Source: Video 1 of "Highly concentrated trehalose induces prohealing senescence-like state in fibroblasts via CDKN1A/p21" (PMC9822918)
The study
The authors grow primary human dermal fibroblasts, isolated from the skin of one-year-old donors, as flat monolayers or inside collagen gels used to build living skin equivalents. They add trehalose, a disaccharide of glucose, at high concentration and test what it does to the fibroblasts.

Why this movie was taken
It is the vehicle control (the paper gives PBS as vehicle) in a set of four movies; the others show the same kind of cells with trehalose at 30 mg/ml, trehalose at 100 mg/ml, or sucrose at 100 mg/ml. One field of a fibroblast monolayer is filmed by phase contrast microscopy. There is no fluorescent marker or stain; the grey levels are phase contrast only. Single panel, 156 frames. The printed clock starts at 0 h and ends at about 51 h 40 min, which gives about 20 min between frames. Printed scale bar 10 µm, lower left; frame number, date and elapsed time, lower right.

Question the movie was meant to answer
What are the shape, arrangement and number of fibroblasts over about two days in culture without added sugar, as a baseline for the treated cultures?

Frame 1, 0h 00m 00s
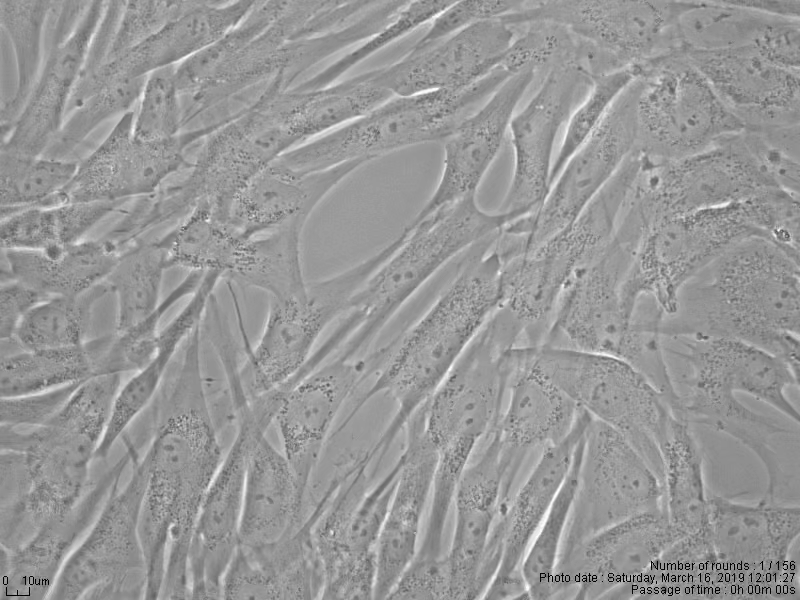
These are primary human dermal fibroblasts, the cells that build and remodel the dermis's collagen matrix. In culture, each one grips the substrate through integrin adhesions, pulls on it with actomyosin stress fibres and crawls by extending a leading edge. Crowding normally aligns fibroblasts and slows both migration and division. This vehicle control will show how far shape, arrangement and cell number change over two days without added sugar, so that trehalose effects can be told apart from ordinary growth and crowding and, using the sucrose culture, from a general high-sugar or osmotic load.

At the start the monolayer is nearly confluent and looks healthy. Most cells are well spread, from slender spindles to broad polygons, and neighbours run roughly parallel in local streams, with thin processes crossing other cells. Bare substrate remains between them, and the smooth, inward-curving cell margins around the largest gap suggest edges under contractile tension between adhesion sites. Pale oval nuclei carry dark nucleoli, consistent with active ribosome production, and are flanked by granules, probably lysosomes, mitochondria or lipid droplets, which phase contrast cannot distinguish. I see no clear rounded mitotic cell, but mitosis is brief, so one frame cannot tell us whether the population is cycling.

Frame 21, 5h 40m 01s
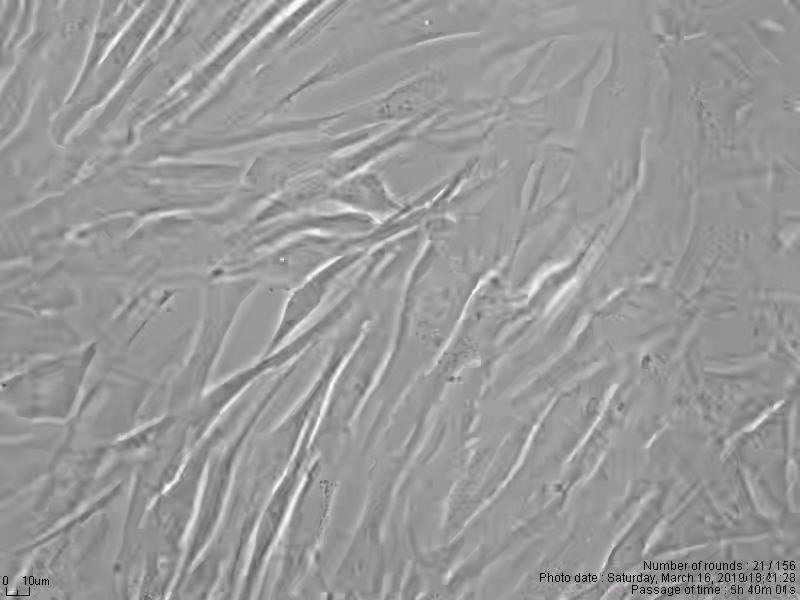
The fibroblasts are cycling, which answers the question left open at the start, and divisions recur through these first hours. At about 2 h 20 min one cell is a two-lobed pair, most likely in cytokinesis. Another, rounded but still tethered by tapering processes, shows a dark central bar, probably a metaphase plate, and 20 minutes later two bright lobes lie in its place. More cells round near 3 h 40 min, 4 h 20 min (two of them, the lower a pair 20 minutes later), 5 h 20 min and 6 h 20 min. Most are round for only one or two views, as expected if mitotic cells loosen their adhesions, stiffen the actomyosin cortex, divide and respread.

The others keep crawling: the large central gap narrows and closes within the first few hours, while another opens next to it, toward the lower left, and persists. Space is therefore being redistributed as cells pull and slide, not simply filled. Cells through the centre now look slimmer and more parallel, consistent with contact guidance between crowded neighbours. The fading of granules and nucleoli is video compression, so it says nothing about organelle loss. Frame spacing puts this view at about 6 h 40 min.

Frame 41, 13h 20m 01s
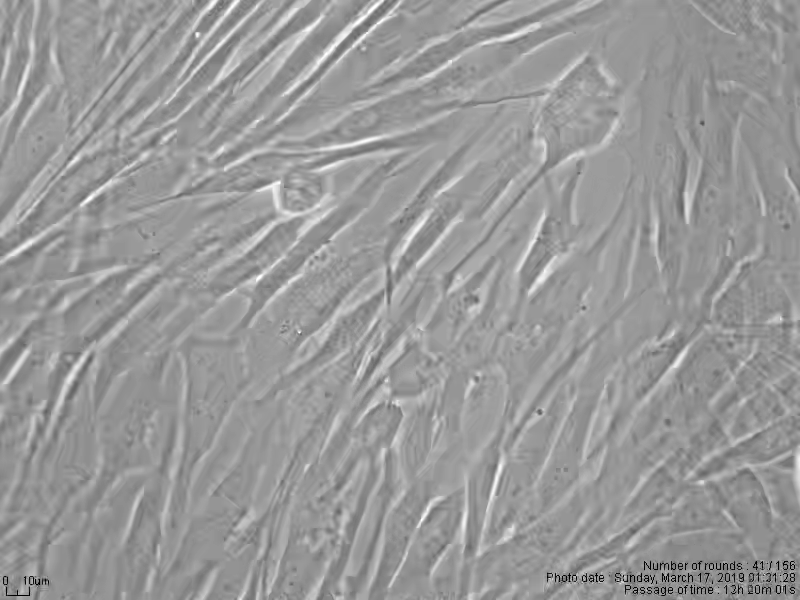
Division is frequent through the night, so crowding has not yet stopped the cell cycle, and rounding cells themselves open gaps in the sheet. The fibroblast round near the top right at 9 h, with a dark central band, gives way to two flattening cells 20 minutes later. At 10 h others are round at the left and bottom, the latter with a bar that is probably a metaphase plate; the left one is a bright pair by 10 h 20 min. The clearest sequence is in the lower-left gap, where a flat cell draws in to a tethered lens at 10 h 20 min, is a ball at 10 h 40 min, and by 11 h has been replaced by two dark daughters lying end to end. In other cultures daughters respread along retraction fibres into the mother's footprint (PMC7614879). At least five more cells round in this interval, one of them now in the upper-left stream. The broad granular cell at the upper right, trailing long thin processes, may be retracting before mitosis or moving.

The lower-left gap widens as that mother cell retracts, then is largely covered between 12 h 20 min and 13 h 20 min, so respreading and sliding refill it faster than added cells alone could. A smaller gap has opened at the upper right. Slender fibroblasts now form tighter parallel streams.

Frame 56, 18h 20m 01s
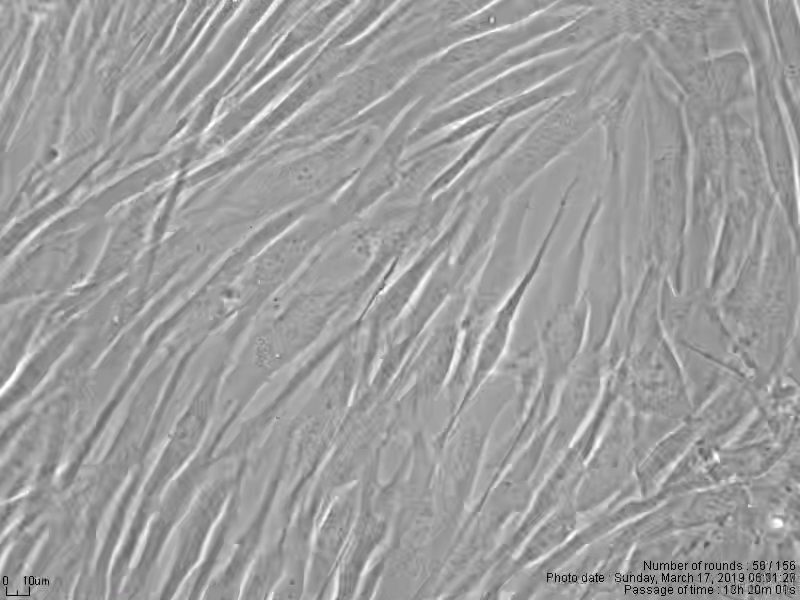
The fibroblasts are still dividing while they refill their own gaps. The granular upper-right cell flagged before rounds into a sharp ball at 13 h 40 min and 20 minutes later is two bright, blebbing lobes, probably daughters finishing cytokinesis, when cortical tension often drives blebbing. Both have flattened out of view by 14 h 20 min. On the left, a cell round at 15 h is a two-lobed pair at 15 h 20 min and flat 20 minutes later. Two more thick, granular cells toward the bottom, at about 15 h 40 min to 16 h 20 min, are also brief and probably dividing.

The gap beside the first pair opens into a smooth oval as the mother leaves it and a spindle cell retracts to a compact lens by 16 h, probably leaving neighbours under tension at its edges. By 17 h 20 min that cell has sent a long process back into the space, and now thin fibroblasts span most of it. Such rapid reversal points to adhesion turnover and crawling.

Streams now fan out from a focus at the upper right, resembling the orientation defects of other aligned fibroblast layers. At the lower right, a cell ringed by dark vesicles at 17 h is granules and a bright body 20 minutes later, the first likely death.

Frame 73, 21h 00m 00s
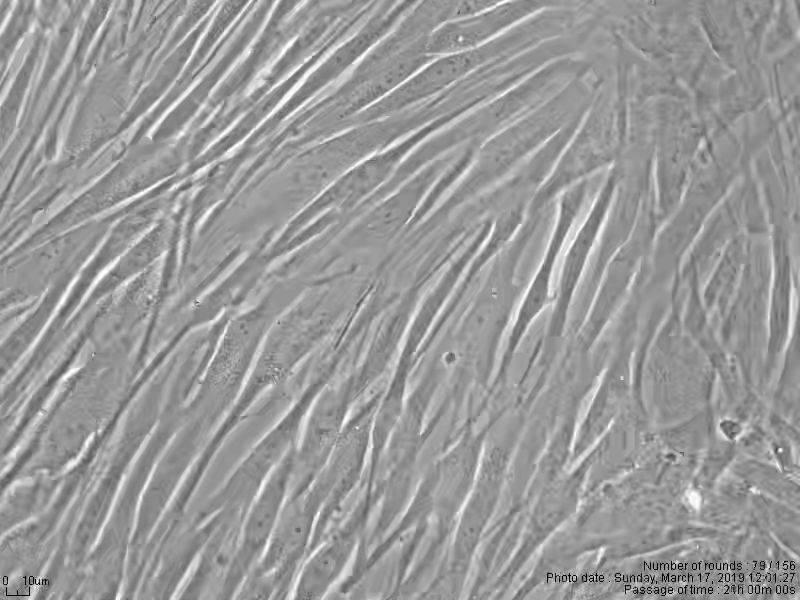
The fibroblasts are still rearranging into an aligned sheet, with fewer cells rounding than earlier and one probable division. In the closing gap, a cell rounds at about 20 h 40 min and stays round, with a mottled dark centre, at 21 h; 20 minutes later slender cells occupy the site. I see no separate daughter lobes, but the quick return to a flat shape fits mitosis. The date stamps place this frame about 5.5 h after the last, so the clock probably reads 24 h.

The spindle cell in the gap changes length and position, and several slender neighbours now lie beside it with only narrow slits between. A thick spindle from the bottom appears to crawl along the stream and thin out, consistent with contact guidance. The fan persists but its focus is less sharp, so the orientation defect is probably being reworked.

At the lower right, a beaded strand lies along the axis of a stretched cell at 19 h, and beside it the rough material condenses into a compact bright body within about 40 minutes, joined by dark refractile bodies that persist. Unlike the mitotic cells, these never respread, so a blebbing collapse is the likeliest reading, with debris still possible. The smooth patch above them may be a gap or a very flat cell.

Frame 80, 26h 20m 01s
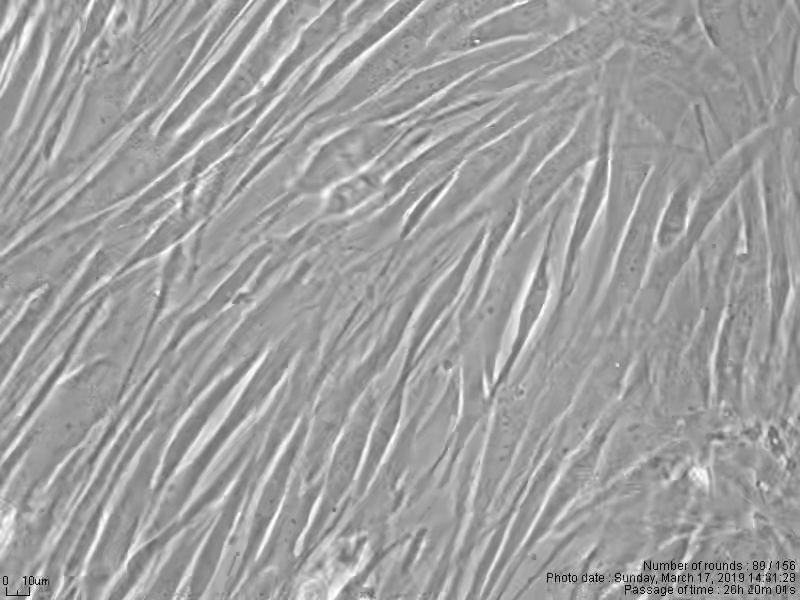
The fibroblasts are still dividing after a full day. A cell near the bottom, thick and refractile about 20 minutes in, is nearly flat again 20 minutes later. To the upper right, a cell drawn into a tethered lens at 25 h is two bright lobes at 25 h 20 min, daughters late in cytokinesis, and they too flatten within 20 minutes. Now a lumpy cell or pair interrupts the central stream and another thickens at the bottom edge, both probably in or leaving mitosis. Such quick flattening suggests daughters rapidly rebuild adhesions and fit back between aligned neighbours.

The spindle cell in the old gap loses its side branch to a neighbour and becomes a smooth bipolar spindle, its lower tip nearly fixed while the body shifts toward it. This suggests selective adhesion release and traction along the stream.

Death-like change goes on beside this. At the left edge, a cell turns rough and beaded at about 24 h 20 min and leaves a bright mass that has not respread two hours later, probably another collapse, although much of it lies outside the field. Slender cells also thread through the smooth area at the lower right, where the bright body persists without respreading, still favouring death or debris.

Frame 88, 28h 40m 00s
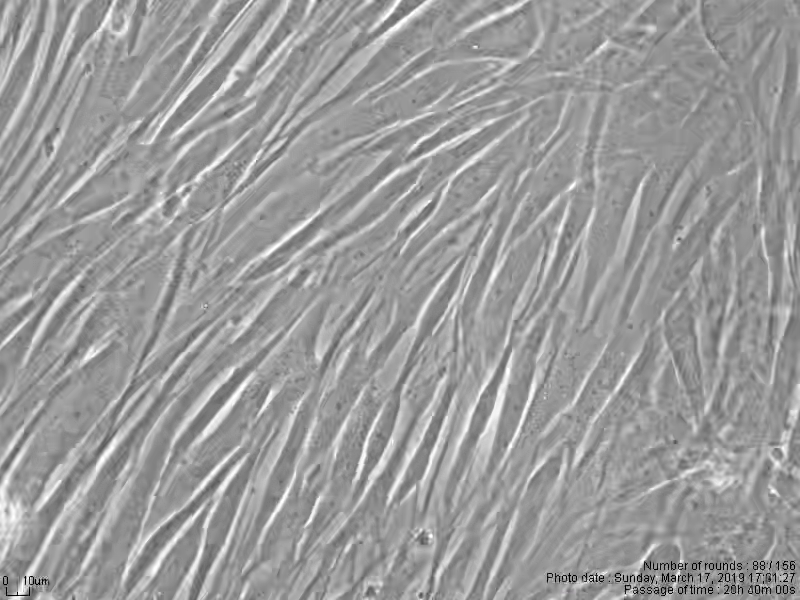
The sheet keeps absorbing new cells and packing tighter. The lumpy cell or pair in the central stream breaks into bright lobes within about 20 minutes, and by an hour slender cells run straight through its place. The thick cell at the bottom edge flattens just as fast. Both fit mitotic exit, though I cannot trace individual daughters. A small knot of refractile material now crosses the stream at the left; it could be another division or debris.

The spindle cell in the old gap has moved down along the stream, past the tip that earlier seemed fixed, so that anchorage was temporary. Slender neighbours now occupy its former space. That suggests the gap closed largely by sliding between aligned cells.

At the right, a wedge-shaped cell emerges with a straight edge tapering to a point just above the dying cell or debris, probably pulled taut by stress fibres. That bright material still has not respread. Alignment remains imperfect here, with cell axes converging rather than running parallel.

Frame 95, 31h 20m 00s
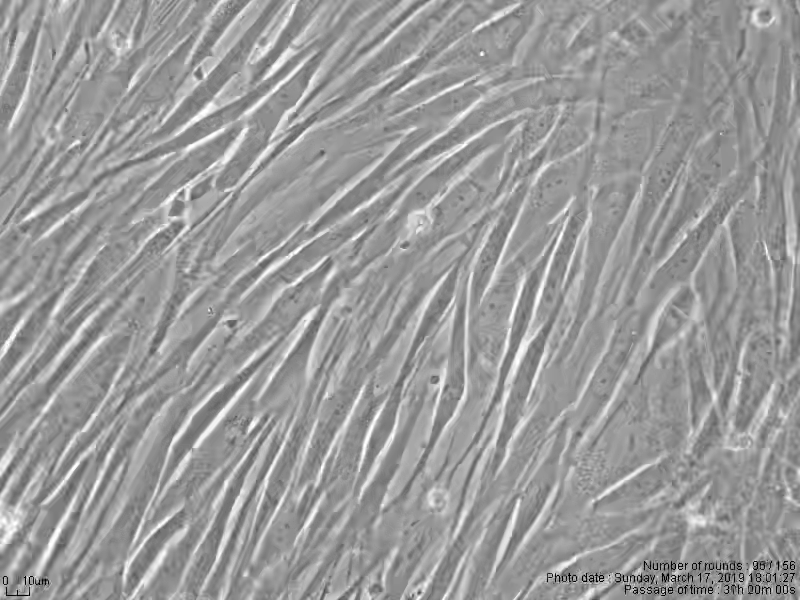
The fibroblasts are still dividing in a tightly packed sheet, so crowding has not fully arrested the cycle. In the left stream, a large cell rounds near 29 h 40 min, becomes a bright, lobed body 20 minutes later, and is gone by 30 h 40 min, with aligned cells across the site. This fits mitosis and rapid respreading. Near the lower-left edge another cell is round at 30 h beside a smooth strip it seems to have drawn back from, and is elongating again 20 minutes later, so it probably also divided in place. Round bodies near the upper-right and lower-right edges are less clear, and floating cells could explain those.

Two small refractile bodies on the central stream behave differently. One stays round for over 40 minutes; the other drifts steadily along the cell axis for more than two hours, probably debris carried on moving fibroblasts. The left knot also persists, now as angular slits between strands, which argues against a single mitosis.

At the right, the taut wedge is remodelled as a slender neighbour bows into a loop beside it, probably through shifting adhesions and tension. The bright lower-right material still has not respread.

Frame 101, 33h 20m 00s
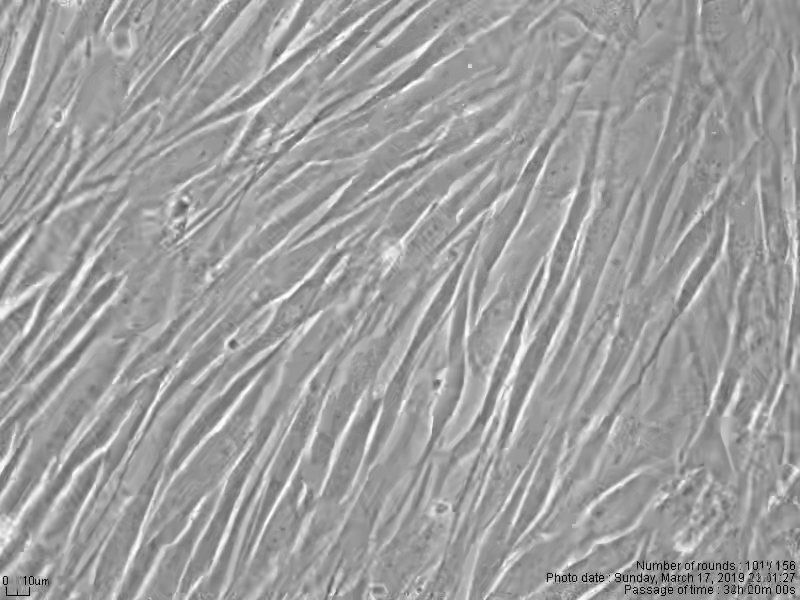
The sheet is re-aligning and sliding, and one fibroblast divides within it. Where a cell had bowed into a loop at the right, two rounded lobes lie in contact at about 31 h 40 min, and 20 minutes later two dark, smooth-edged spindles lie nearly end to end along the same axis. They are most likely daughters that respread along the mother's former axis; the loop disappears as the mother rounds up.

By 32 h 40 min the upper of the two is a lens-shaped spindle lying higher up, with a long thin process trailing back toward the other, as expected if it crawls forward faster than its rear adhesions release. Near the fan's focus, cells that arched sideways give way to long spindles running down into the stream, so the orientation defect is being combed out or pushed toward the edge of the field, probably by contact guidance.

The left knot condenses into dark and bright refractile clumps, favouring debris or a dying cell over the slits I described earlier. The lower-right body loosens into a wider granular patch, consistent with fragmentation. The central debris keeps drifting along the cell axis.

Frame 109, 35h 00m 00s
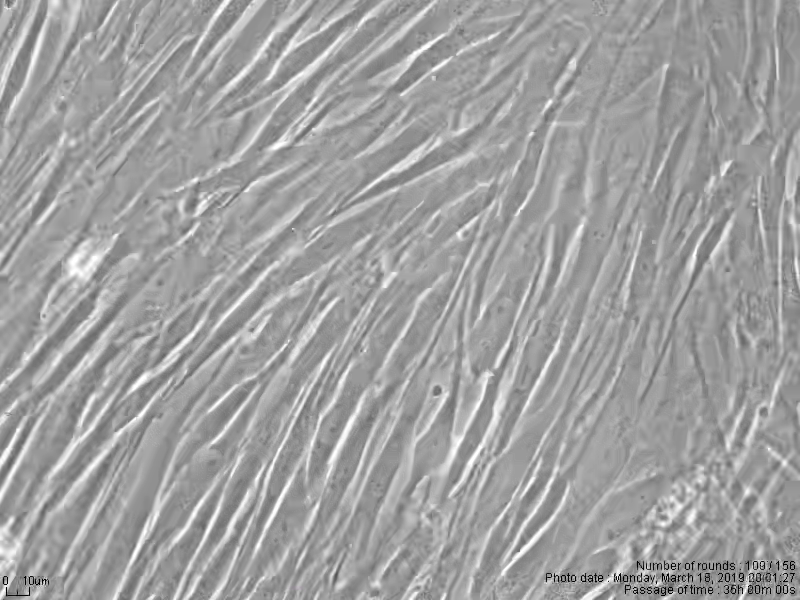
Another fibroblast completes division after nearly a day and a half, within a sheet that is already strongly aligned. In the left stream it is a large oval with a dark bar across it at 34 h, probably a metaphase plate; 20 minutes later two lobes share a straight border, and by 35 h both have flattened between their neighbours.

Close by, a different sequence begins. A long, bright body with a rough outline lies parallel to the stream about 20 minutes before the end, then becomes compact, with a thin line leading away. It shows no plate, and the rough strand before rounding resembles blebbing collapse more than smooth mitotic rounding, although mitosis is not excluded. At the lower right, a long granular band appears along the local cell axis within the last 20 minutes, perhaps a second stretched cell blebbing, perhaps spread debris.

Just below the left body, a smooth strip widens between slender cells, either a very flat fibroblast or a gap opening under tension. At the right, the lens-shaped spindle edges upward with its process trailing, supporting crawling limited by rear release, while the taut wedge is gone. The round counter and date stamp suggest the clock now reads 36 h.

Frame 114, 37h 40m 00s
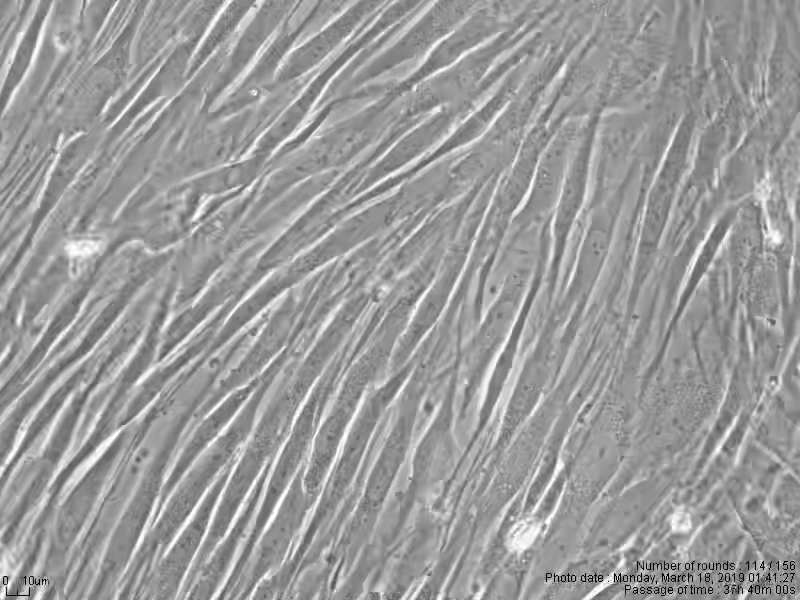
Several fibroblasts seem to collapse within about an hour, the first cluster of likely deaths, and no division completes visibly. At the lower right, the granular band condenses into a round body within 20 minutes. At the bottom end of a stream, a spindle with smooth edges turns rough at its lower end at about 36 h 20 min and has a bright round body there by 36 h 40 min. At the right edge a rough mass appears at the same time and stretches into two lumps. All persist for about an hour or more, whereas dividing cells flattened within 20 to 60 minutes, so blebbing contraction and death fit better than mitosis, though the two lumps could be slowly separating daughters.

The left body has stayed compact for at least 100 minutes without showing a plate or daughters, which favours death there too. The line leading from it is now slack and wavy, perhaps a remnant that has lost tension, perhaps a neighbour's process.

Elsewhere the aligned sheet holds its streams. A central spindle lengthens along its stream, while the right-hand lens-shaped cell thickens but hardly advances, its trailing process still attached.

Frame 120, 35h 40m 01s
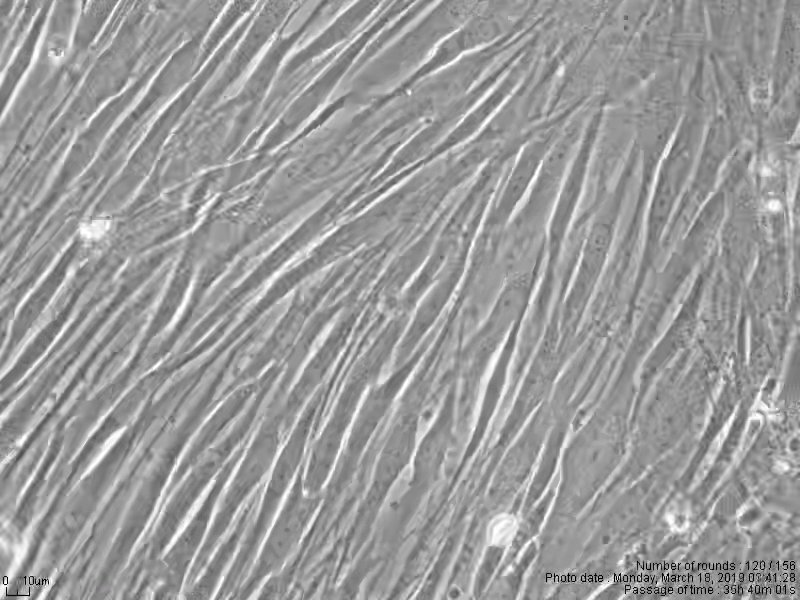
The fibroblasts keep adjusting length within a sheet whose streams hardly change, and I see no completed division. In the lower-left stream, a spindle joined to a long strand loses that connection at about 39 h. Within roughly 20 minutes it becomes a short, thick lens, as expected if one end's adhesions fail and actomyosin tension draws the process in. It stays lens-shaped, so entry into mitosis is possible but unproven. At the right, the lens-shaped spindle does the reverse, flattening among its neighbours, probably after respreading.

The wavy process beside the left body straightens and fades toward the stream, so it may belong to a living neighbour taking up slack. The body itself, like those at the bottom and lower right, stays compact for two more hours, favouring dying cells or debris over mitosis. The right-edge lumps separate without flattening, which weakens the daughter-cell reading. The date stamp makes this 39 h 40 min.

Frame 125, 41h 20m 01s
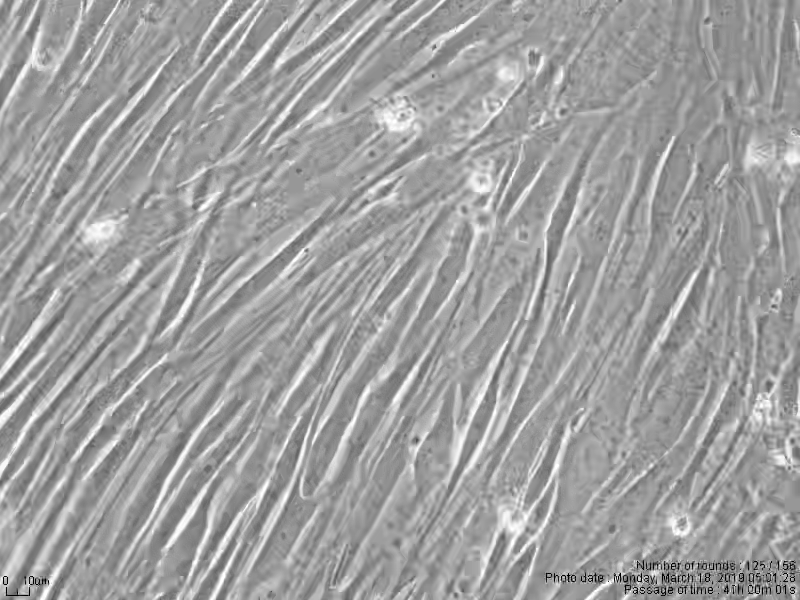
Several neighbouring fibroblasts near the fan's focus appear to be dying, in the clearest death-like sequence so far. One slender spindle develops a beaded edge by about 40 h 20 min. Within the next 20 minutes, rough, blebbing strands lie along its axis, along the central stream and nearer the focus. The strand nearest the focus broadens into a rough patch, then condenses into a granular body, while the spindle's material collapses into small round bodies. This fits apoptotic contraction, in which actomyosin drives blebbing as adhesions fail. Ruptured cells or settling debris remain possible, but the stretched, stream-aligned forms favour cells collapsing in place. Without plates or paired daughters, mitosis is unlikely. The central strand smooths again, so not every affected cell is clearly lost.

Surrounding fibroblasts stay aligned and no large hole opens, probably because overlapping neighbours cover the sites. The lower-left lens is replaced by slender cells, favouring re-extension over mitosis. The bottom body shrinks and roughens without respreading, strengthening the death reading there.

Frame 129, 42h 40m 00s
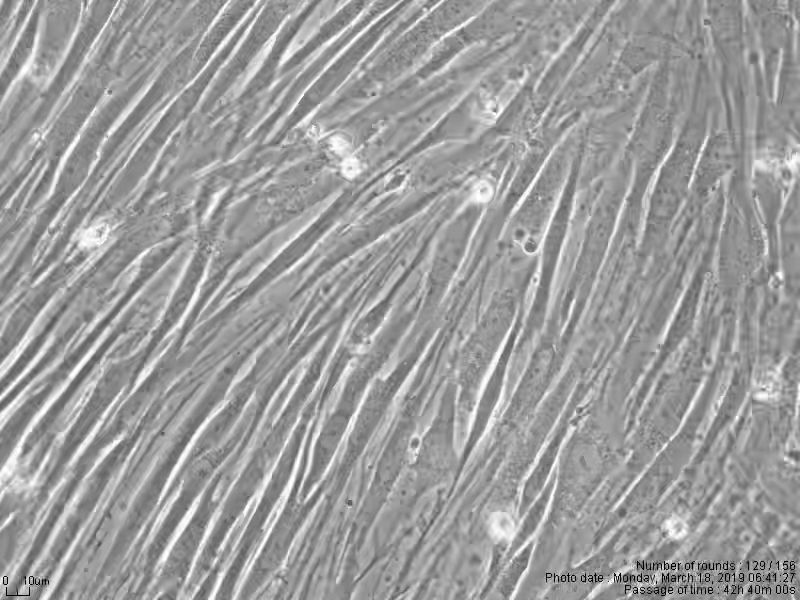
The death-like sequence near the fan's focus has moved from collapse to fragmentation. The granular body there breaks into bright lobes within about 20 minutes, then shifts down the stream as two main lobes with smaller pieces beside them. None flattens over the next hour, unlike the earlier daughters, so breakup into apoptotic fragments is more likely than division. The drift suggests that adhesion is lost and the remains ride on moving neighbours. Another round body sharpens but stays compact. A blurred ring comes into focus nearby as two small vesicle-like bodies, probably debris settling onto the sheet.

Living fibroblasts stay aligned and slender cells still cross the affected area. A small angular opening grows between the central strands, perhaps a gap held open by tension. The bottom body becomes larger, rounder and smoother, so my description of simple shrinkage was incomplete; swelling after death or a rounded living cell both remain possible. I see no clear mitosis.

